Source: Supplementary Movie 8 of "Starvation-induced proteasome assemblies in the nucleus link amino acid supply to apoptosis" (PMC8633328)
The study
The authors starve cultured mammalian cells of nutrients, follow fluorescently tagged proteasome subunits in the nucleus, and compare their behaviour with that of other nuclear structures.

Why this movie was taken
It is a comparison movie in a set of fluorescence recovery after photobleaching (FRAP) experiments; companion movies film a tagged proteasome subunit and histone H2A. Here, live human HCT116 colon cancer cells transiently express GFP-53BP1 (green), which marks foci at DNA double-strand breaks. The cells were gamma-irradiated, with foci allowed to form over 4 h; they were not starved. A small chosen region is bleached with the 488 nm laser at full power, and the same laser, attenuated, is used for imaging. Single panel, laser scanning confocal. A white arrow is drawn beside one nucleus; it presumably points to the bleached focus, but this is not stated. The printed clock runs from 00:00 to 02:28, labelled "s" but apparently minutes:seconds, over 100 frames (about 1.5 s apart). Scale not given.

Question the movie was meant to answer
What happens to GFP-53BP1 fluorescence at a focus after it is photobleached, over the time filmed?

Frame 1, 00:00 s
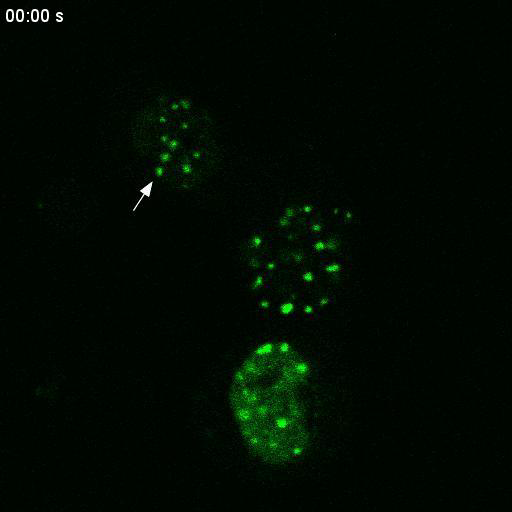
These HCT116 nuclei are holding a DNA damage response 4 h after gamma irradiation: GFP-53BP1 has gathered into foci that mark double-strand breaks. From other work, ATM signalling at a break modifies the surrounding chromatin, and 53BP1 docks there by reading H4K20 methylation together with RNF168-made ubiquitin on H2A (PMC11854596). Once docked, it restrains DNA end resection and favours end joining. A focus is therefore a crowd of molecules over a large chromatin domain, and it can look stable while its members come and go.

FRAP will test that turnover. Bleaching destroys the fluorophore, not the focus, so signal returns only if unbleached 53BP1 exchanges in, from the nucleoplasm or from unbleached parts of the focus.

Three nuclei show about ten or more foci each in this plane, and the arrowed focus at the edge of one nucleus is still bright, so this is probably the pre-bleach state. The unbound pool differs: the lowest nucleus has strong diffuse GFP-53BP1 around a dark area, probably a nucleolus, while the other two have little between their foci. Uneven transient expression likely explains this; loss of unbound 53BP1 could add to it, since in other irradiated cells the protein is degraded everywhere except at breaks (PMC4206297). The faint haze in the arrowed nucleus spreads over its whole area, so it still amounts to a reserve several times the content of one focus.

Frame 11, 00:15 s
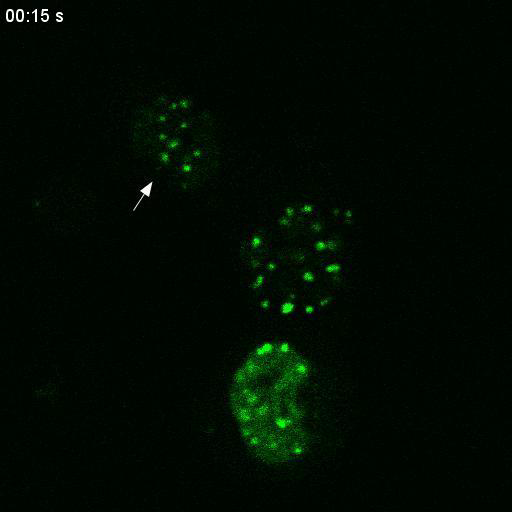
The arrowed focus has now lost its visible GFP-53BP1, which sets the starting point for the exchange test. It held steady through clock 00:13 and was gone by 00:15. A repair domain is unlikely to disassemble that fast by itself, and the other foci in this nucleus kept their places and roughly their brightness, so a shift of the nucleus or the focal plane is also unlikely. This is almost certainly the bleach, and it confirms that the arrow marks the target and that the opening frames were pre-bleach.

The break-flanking chromatin is presumably intact, its binding sites still occupied by 53BP1 that no longer fluoresces. For the signal to return, those molecules must leave and fluorescent ones dock in their place. No clear return is visible yet, but too little time has passed to judge binding: in other FRAP work on compact 53BP1 foci, half-times averaged about 20 s, with only about 55% back within a minute (PMC12461648).

The unbleached foci here and in the other two nuclei serve as controls for imaging fade and drift. One of them already warns of drift: a focus in the upper part of the middle nucleus has lost about half its brightness and blurred since the start. It was never bleached, and the fall began before the bleach, so that break has probably moved out of the plane.

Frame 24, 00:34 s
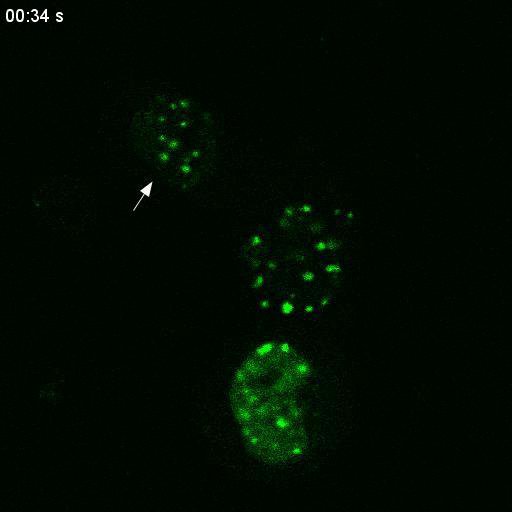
The bleached repair focus is still dark about 20 s after the bleach, so little fluorescent 53BP1 has docked there in exchange for the bleached molecules. Freely diffusing protein would normally refill so small a spot within seconds. The continued darkness therefore suggests that most 53BP1 at this break is held on the modified chromatin and leaves slowly.

The other foci in the same nucleus keep their positions and are at most slightly dimmer, and most foci of the two neighbouring nuclei also persist. Imaging fade or focal drift is thus unlikely to be hiding a strong recovery.

The weak unbound pool in this nucleus is not a strong rival explanation. At steady state each departing molecule is replaced by another, and most of those in this nucleus escaped the bleach, so the pace depends mainly on how often bound molecules leave. The thin pool matters in two lesser ways: a small return could be lost in the noise, and a released bleached molecule may rebind the same focus before it escapes. Exchange over a minute or more remains possible.

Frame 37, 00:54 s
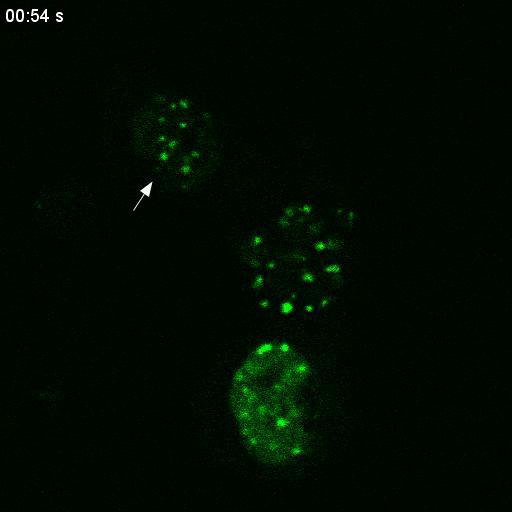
The bleached focus may be taking up its first fluorescent 53BP1 about 40 s after the bleach. A very faint spot now lies at its site, a few per cent of the original signal, and it shows only when neighbouring frames are considered together. Most of the population has clearly not exchanged. Twice the earlier waiting time without a large return makes a mostly fast-exchanging population less likely, though it does not yet separate slow turnover from a stably held fraction.

The unbleached foci in the same nucleus keep their arrangement and much of their brightness, so their break-flanking chromatin still holds 53BP1 and is not moving far on this timescale. In the lowest nucleus the brightest foci also persist, while weaker ones shift slightly in contrast against the diffuse pool, probably from small chromatin movements or focal drift rather than repair or new damage.

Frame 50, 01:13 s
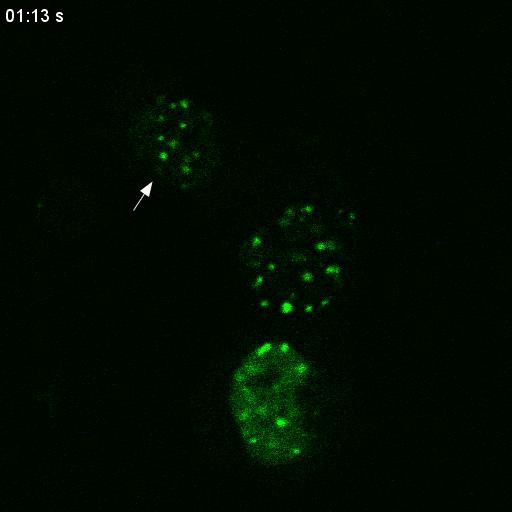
The bleached repair focus has regained a little 53BP1 about a minute after the bleach. A faint patch at its site now stands out from the nucleoplasmic haze and holds roughly 7-8% of the original signal, after rising gradually over this interval. A few molecules have probably exchanged, while the great majority have not. A population that mostly exchanged within tens of seconds should be far brighter by now, so slow release from the modified chromatin, or a stably held fraction, becomes more likely.

Neighbouring foci in the same nucleus keep their arrangement but no longer their brightness: the two on the far side from the arrow have lost about a third and nearly half of their signal, while the focus next to the target is steady and one at the opposite end has brightened. Imaging fade should dim them all alike, so the nucleus is probably tilting or shifting slightly in depth. Such movement could also bring unbleached material into the target site, so the small return is not certain to be exchange. The steady neighbour makes it unlikely that a large return is hidden below the plane.

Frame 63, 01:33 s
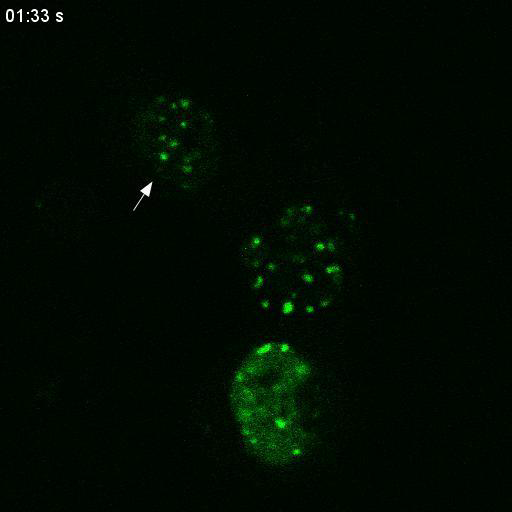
The bleached repair focus makes no further net gain of 53BP1 up to about 80 s after the bleach. Its faint patch persists through most of the interval and dips near the end, staying below a tenth of the original signal and far weaker than the neighbouring foci. If all bound 53BP1 turned over with a half-time near 20 s, the focus would by now be more than nine-tenths refilled; even compact foci in other unirradiated cells, which keep a slow or immobile part, regained about 55% within a minute (PMC12461648). Most molecules at this break are therefore released much more slowly, or held stably.

Elsewhere the damage response keeps its layout. The strongest foci stay in place in all three nuclei, as expected if the break-flanking chromatin remains marked and confined. The two dimming foci across the arrowed nucleus continue to weaken, one now well below half its starting brightness. In the lowest nucleus, one focus near the edge blurs and a weak one becomes clearer. These opposite changes fit slight chromatin or focal movement better than 53BP1 release or new recruitment.

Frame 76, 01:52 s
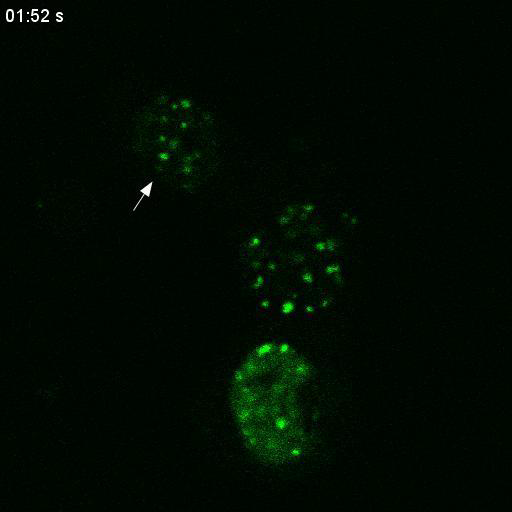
The bleached repair focus still shows only a faint patch of 53BP1 nearly 100 s after the bleach, about a tenth of its original signal at most. The patch is weak but stays at the same place above the surrounding haze. With a half-time of one minute about two-thirds should have returned, so most exchange at this break is probably slower than that, or most of its 53BP1 is held stably.

Several unbleached foci in this nucleus are now clearly dimmer, two of them at about half their starting brightness or less. They are not obviously feeding the bleached site: their losses are far larger than its gain, foci at the other end hold or brighten, and the haze between them hardly changes. Movement in depth is the likelier cause.

The middle nucleus shows the same kind of change at its upper end around 01:40-01:50. One focus there dims and spreads, a faint neighbour strengthens beside it so that the two look like one elongated body, and a pair of small foci at the edge fades and shifts sideways. The chromatin there is probably moving or turning through the plane; nothing shows that breaks have been repaired or newly formed.

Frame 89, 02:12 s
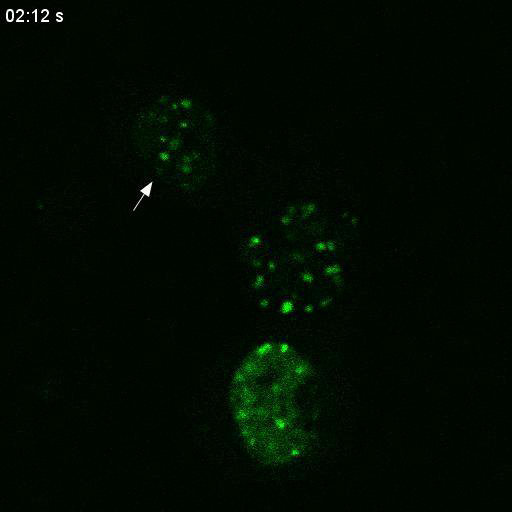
The bleached repair focus shows no further return of 53BP1 about two minutes after the bleach. The faint patch is steady at roughly a tenth of the original signal, with no rise over this interval. If all bound molecules exchanged with a two-minute half-time, about half the signal should be back, which would stand out beside the neighbouring foci. The pattern looks more like a small exchanging fraction with the rest held for minutes than like a single slow refilling of the whole focus, though one noisy trace cannot settle that.

The unbleached foci keep their arrangement in all three nuclei, but their brightness changes unevenly: some, including a bright focus at the edge of the lowest nucleus, are well below their starting level, while others are unchanged. Gradual imaging fade alone would not produce such differences, so slow movement in depth is probably involved. It could trim the measured return, but the focus nearest the target still keeps most of its signal, so a large hidden recovery remains unlikely. The repair domains otherwise did not visibly change.

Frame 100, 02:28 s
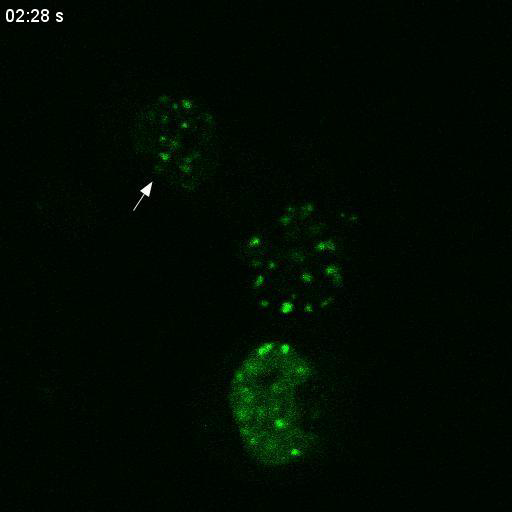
The bleached repair focus ends the movie with only a small return of 53BP1 about 2 min 15 s after the bleach. The faint patch at its site looks slightly more distinct in this frame, but over the interval it stays near a tenth of the original signal and remains much weaker than nearby foci.

The simplest reading is that most 53BP1 at this break stays docked on the modified chromatin for minutes, so bleached molecules keep occupying its binding sites, while a small part exchanged within the first minute or so. Slow drift in depth could have added or hidden a little signal, and one focus cannot separate very slow exchange from a permanently held fraction.

Strong foci keep their places in all three nuclei, though many are dimmer than at the start, so the repair domains persist throughout. For the study's comparison, this focus behaves as a slowly exchanging structure.

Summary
These HCT116 nuclei hold a DNA damage response 4 h after irradiation. GFP-53BP1 is gathered into foci at double-strand breaks, where other work shows that it docks on modified chromatin and steers repair toward end joining. At 00:00 three nuclei carry about ten or more foci each. The lowest nucleus also has abundant diffuse 53BP1, while the arrowed one has little. The arrowed focus was bright through 00:13 and dark by 00:15, almost certainly from the bleach. It was still dark at 00:34.

A faint patch then emerges at the site between about 00:40 and 01:10 and stays at roughly a tenth of the original signal to the end. Most 53BP1 at this break is therefore probably retained for minutes, with a small part exchanging. Most unbleached foci keep their arrangement, so the repair domains persist, but their brightness changes unevenly: some fall to half or less, others hold or brighten. Slow movement in depth explains this better than imaging fade alone.

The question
After bleaching, the GFP-53BP1 focus stays largely dark for about 2 min 15 s, with a return of only about 10%. The key frames are 00:13 (bright), 00:15 and 00:34 (dark), and 01:13, 01:52 and 02:28 (a faint patch, far below the original signal).

The movie answers clearly that there is no fast or large recovery. In other, unirradiated cells compact 53BP1 foci regained about 55% within a minute (PMC12461648), so this focus is unusually slow or mostly immobile. The companion movies frame it: by the same measure the bleached proteasome focus regains about half its signal within a minute, and the histone H2A domain almost none. 53BP1 here lies much nearer to H2A. Only one focus was bleached in each movie. Movement in depth could have added or hidden a little signal, and very slow exchange and a permanently held fraction remain unseparated. The dim unbound pool mainly adds noise; it should not by itself slow the exchange.

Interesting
1. The lowest nucleus is indented on one side from the start, and the indentation deepens modestly from about 01:10. Its floor stays put while the flanking lobes, mainly the lower one, extend outward, and a bright focus on its upper lip loses more than a third of its signal. The nucleus may be deforming, or tilting through the focal plane. Z-stacks with a lamin or DNA marker would tell.

2. In the middle nucleus, one unbleached focus in the upper part loses half its brightness and blurs within the first 15 s, starting before the bleach. Around 01:40-01:50 other foci at that end change shape and a small pair at the edge shifts sideways. Two adjacent foci nearby look more equal by 02:28, because the brighter one dims by about a third while its neighbour holds. This could be local chromatin movement, 53BP1 loss or clustering of breaks. I favour movement in depth, since the focus spreads as it fades. Three-dimensional tracking with a second break marker would test it.

3. The balance of diffuse and focal 53BP1 differs strongly between nuclei. Excess expression saturating binding sites is likely; cell-cycle state is possible, as is uneven proteasomal removal of unbound 53BP1, which other irradiated cells carry out everywhere except at breaks (PMC4206297). FRAP in cells with endogenously tagged 53BP1 and a cell-cycle reporter, with and without proteasome inhibitor added after foci form, could separate these.

